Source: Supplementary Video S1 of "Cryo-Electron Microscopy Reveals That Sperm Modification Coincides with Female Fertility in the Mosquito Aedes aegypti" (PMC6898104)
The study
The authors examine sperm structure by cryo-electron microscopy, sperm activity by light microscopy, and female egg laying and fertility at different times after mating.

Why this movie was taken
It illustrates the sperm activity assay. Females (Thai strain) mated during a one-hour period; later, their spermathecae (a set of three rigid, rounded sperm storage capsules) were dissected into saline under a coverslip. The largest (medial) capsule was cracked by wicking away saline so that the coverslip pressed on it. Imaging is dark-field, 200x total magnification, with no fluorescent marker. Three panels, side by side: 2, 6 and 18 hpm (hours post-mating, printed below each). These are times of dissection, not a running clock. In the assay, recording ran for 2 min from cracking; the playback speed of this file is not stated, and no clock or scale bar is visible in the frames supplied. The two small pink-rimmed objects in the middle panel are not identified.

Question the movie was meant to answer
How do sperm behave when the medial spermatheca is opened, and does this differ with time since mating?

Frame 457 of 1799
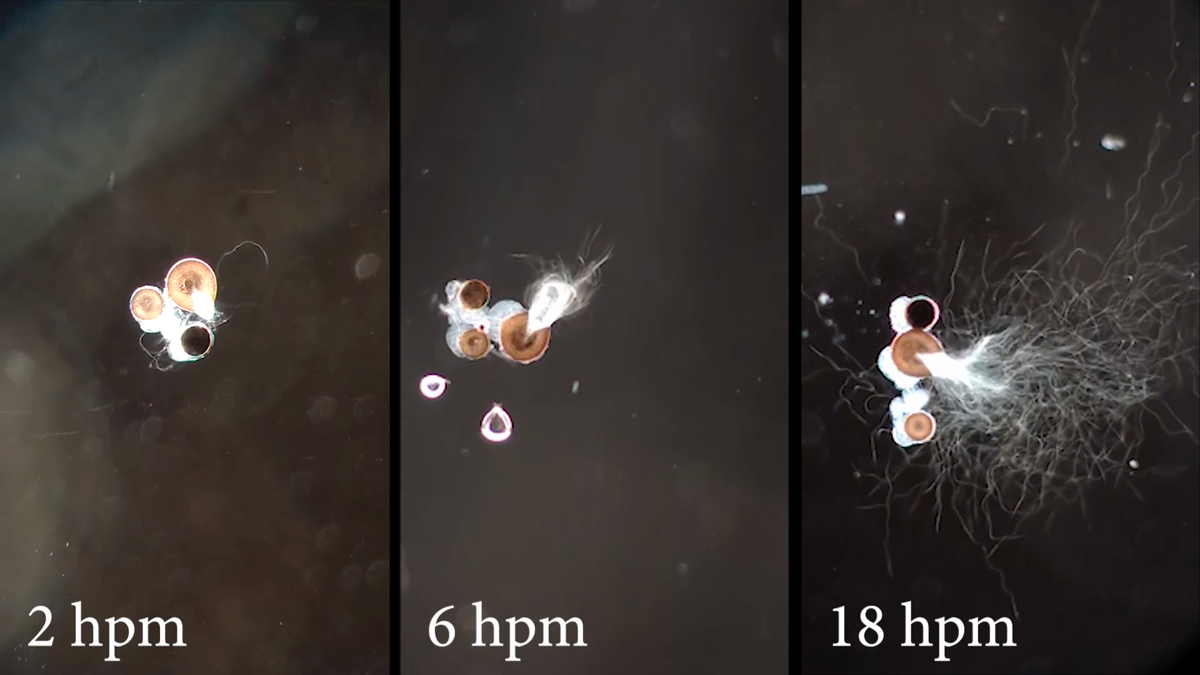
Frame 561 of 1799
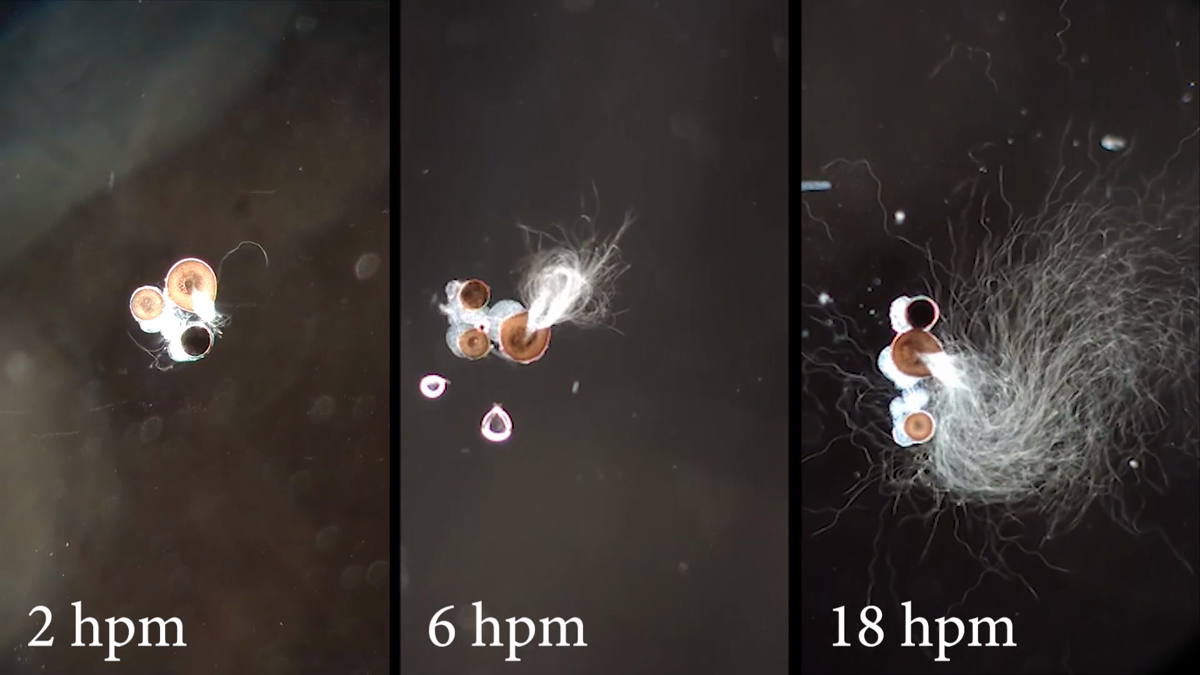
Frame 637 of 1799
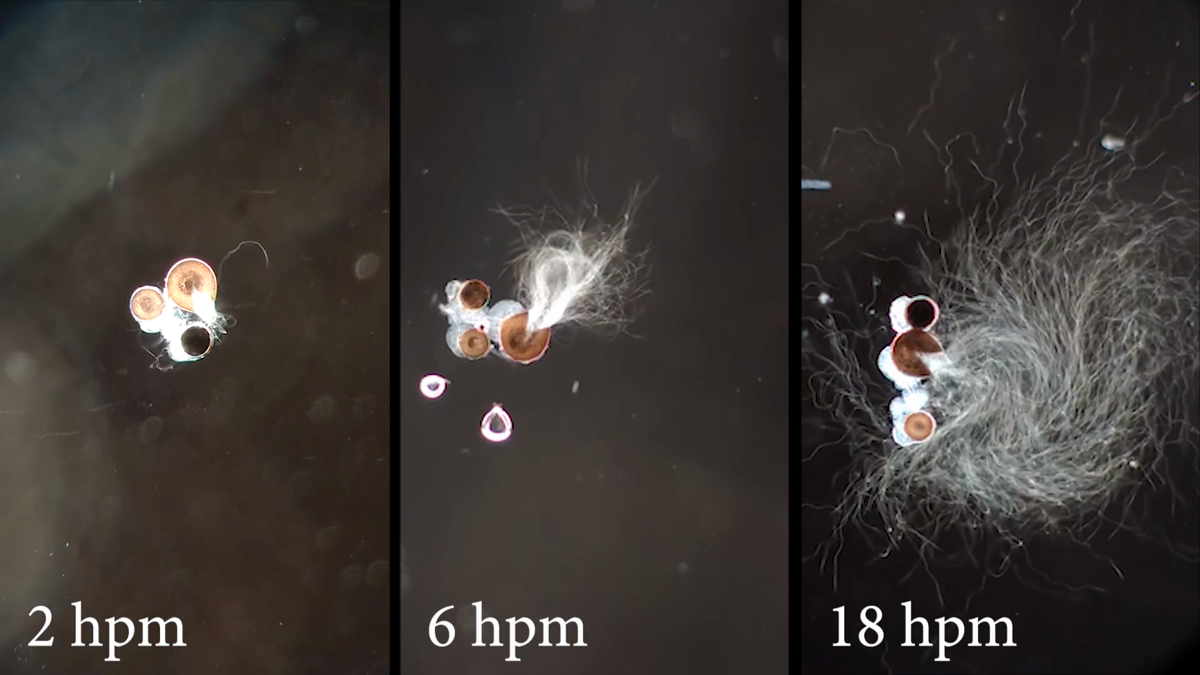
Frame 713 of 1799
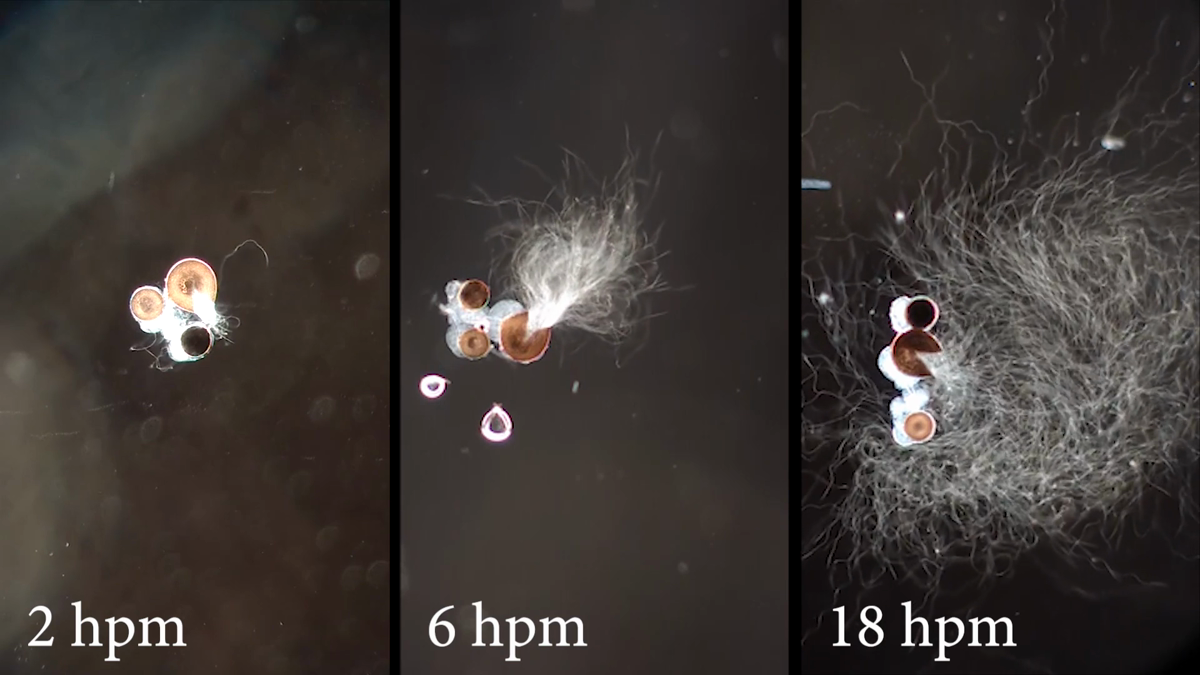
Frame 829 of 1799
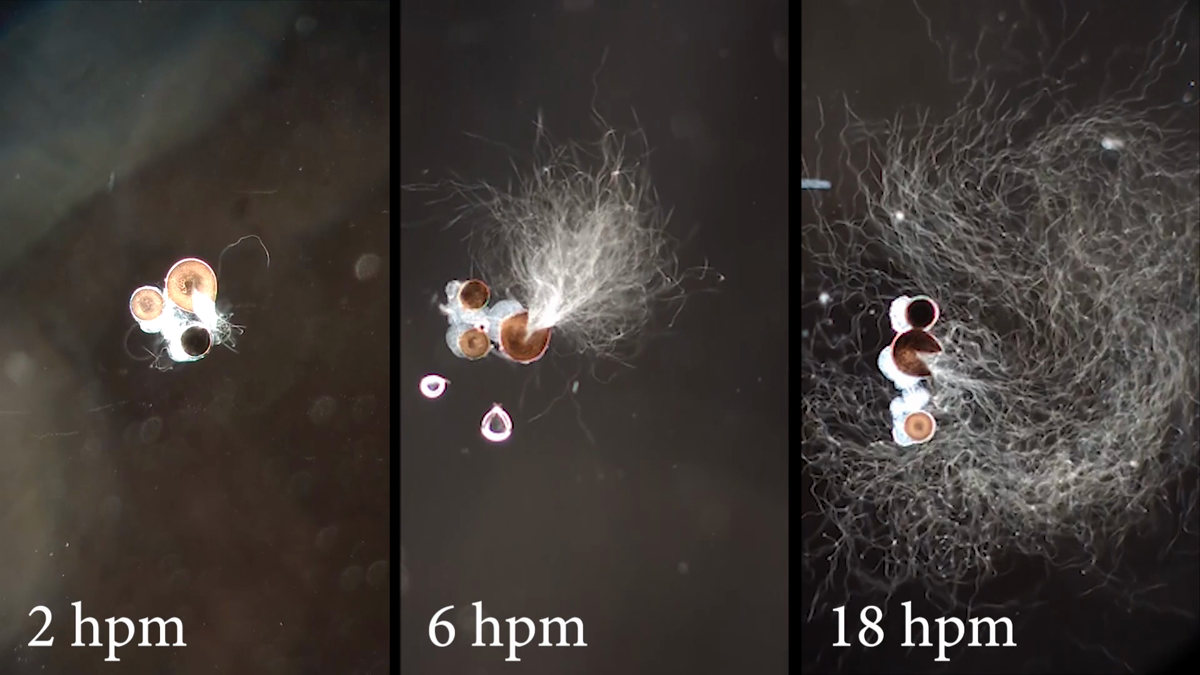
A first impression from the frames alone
Already dispersed sperm switch from a disordered mesh to an aligned swirl as the rest of the capsule empties. Seen: order is not highest at release. The cloud is a criss-crossing mesh at frames 360-462. By frame 514 threads lie parallel over a wide area, including far from the crack, and by 561-637 they curve together. Over the same frames the capsule changes from filled to mostly dark. Inference: added sperm may push the suspension past a crowding threshold for collective alignment. Alternatively, an outflow surge may comb the threads straight. The return to disorder as the cloud thins (713-1029) fits the density idea but also fits decaying flow.

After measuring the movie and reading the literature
Escaped sperm cloud briefly aligns, then tangles again
In one of the three mosquito sperm stores filmed, the tangled cloud outside lined up into a curved stream while the store emptied and then tangled again while still crowded; why it did so could not be settled from this single event.

Two tests that would settle this could not be run: following single sperm to see whether old ones turn, and comparing with beads or immobilised sperm. There is one event, in one of three panels, and no other movie.

What is seen: threads 40 px apart are nearly unrelated at frames 360-505 (correlation 0.10), clearly related at 559-640 (0.31) and unrelated again at 760-1030 (0.09). The change is far above frame noise (0.017) and plain by eye. It fades by 100 px, is weak in the outermost mesh, and is a curved stream rather than a circular vortex: azimuthal order was lower at 577 (0.09) than at 721 (0.32). Order was also high earlier, in the sparse plume (0.30 at 325).

The first reader thought order is lost as the cloud thins. In this region it is not so: brightness was 39 at 721 and 38 at 757, when order was 0.12 and 0.08, but only 28 at 577, when order was 0.33. That argues against crowding alone. Yet close to the crack order does follow brightness (r 0.95 and 0.75), brightness is a poor density gauge, and exposure drifted, so a local crowding effect stays possible.

The other idea, that flow combs the threads, also has trouble. One speck at the cloud's edge sped up more than threefold, but a second speck behind the capsule did not. Thread flow on the right was as fast after order was lost (1.60 at 721) as at 577 (1.47), and the circular component was near zero at 613-649, while order was high. Fast speck motion also occurred at 328-370 with low order.

What fits best is simpler: sperm stream out already parallel, and this dense new stream spreads over or displaces the mesh until supply falls. Dense material is seen entering and bending, and order peaks later with distance in four of five bands. Emptying is fastest at about 541-571 after allowing for exposure, just before the order peak at 574, which agrees but proves little. At 6 h, order also rose and fell without a burst. Cause is inferred.

The paper mentions parallel-looking release at 6 h but, in the parts and Figure 3 read, not this sequence. Rotating crowds of ram sperm are known, and simulated parallel sperm lose order. This is a modest single example of a known kind.

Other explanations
(1) Crowding threshold. For: near the crack order follows brightness better than its rate of rise (r 0.95 vs 0.39 at 60-95 px; 0.75 vs 0.41 at 95-130), and dense ram semen does this (PMC5095218). Against: farther out r is -0.41 and -0.52, with 0.60 and 0.51 for rate; order is lost at 721-757 at higher raw brightness than at 577. Caution: the window match I used before (32.5 vs 33.6) is not exposure-corrected; the swirl was filmed darker, so its density is understated. Frames 721 and 757 stay at or above 577 after rough correction for the corner level, but brightness also depends on depth and focus. A crowding effect in the near region is not excluded: about 20%. (2) Flow (sperm-driven or passive) re-aligning older mesh: about 20%. For: a cloud-edge speck accelerates in the event. Against: flow data above. (3) Passive squeeze or drift as driver of that flow: drift exists outside the cloud and before release; the 2 hpm capsule does not empty, but that is one specimen with unknown pressure. Not separable here. (4) Artefact (compression, exposure, focus): about 5%; saturated pixels excluded, no jump in order at 562, visible by eye.

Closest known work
Nearest: PMC5095218 (opened): ram semen in a ring rotates spontaneously above a concentration threshold and carries dust. Same: collective vortex-like motion of sperm. Differs: confined, far denser, mammal, lasts minutes, tested by dilution. PMC5908526 (opened): in simulations initially parallel sperm lose directional order with time, faster when denser; fits the loss of order here, but has no release from a capsule. PMC5466690 (opened): bull sperm align in viscoelastic, not Newtonian, fluid. PMC6898104 (source, opened): parallel release at 6 hpm. What is left as new: a description of one transient aligned stream from one mosquito spermatheca. No mosquito or insect case was found in 10 searches of titles and abstracts, which is a limited search.

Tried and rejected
Coherence at 15 px: inflated by sparse threads (0.32-0.37 in nearly empty outer regions), and showed only a modest rise in outer bands, 0.28 to 0.33. Capsule windows misplaced, redone. Window PIV biased low by static marks, replaced by optical flow, which itself does not support flow alignment. Automatic tracking of the edge speck jumped to a stuck blob after 454, redone from anchors. The 'falling' matches for proxy 20-30 in a check were not true matches. Emptying-rate timing and the window density match were found on review to be affected by exposure drift and are narrowed here. The claim that fluid flow aligned the cloud has been withdrawn as the leading explanation.

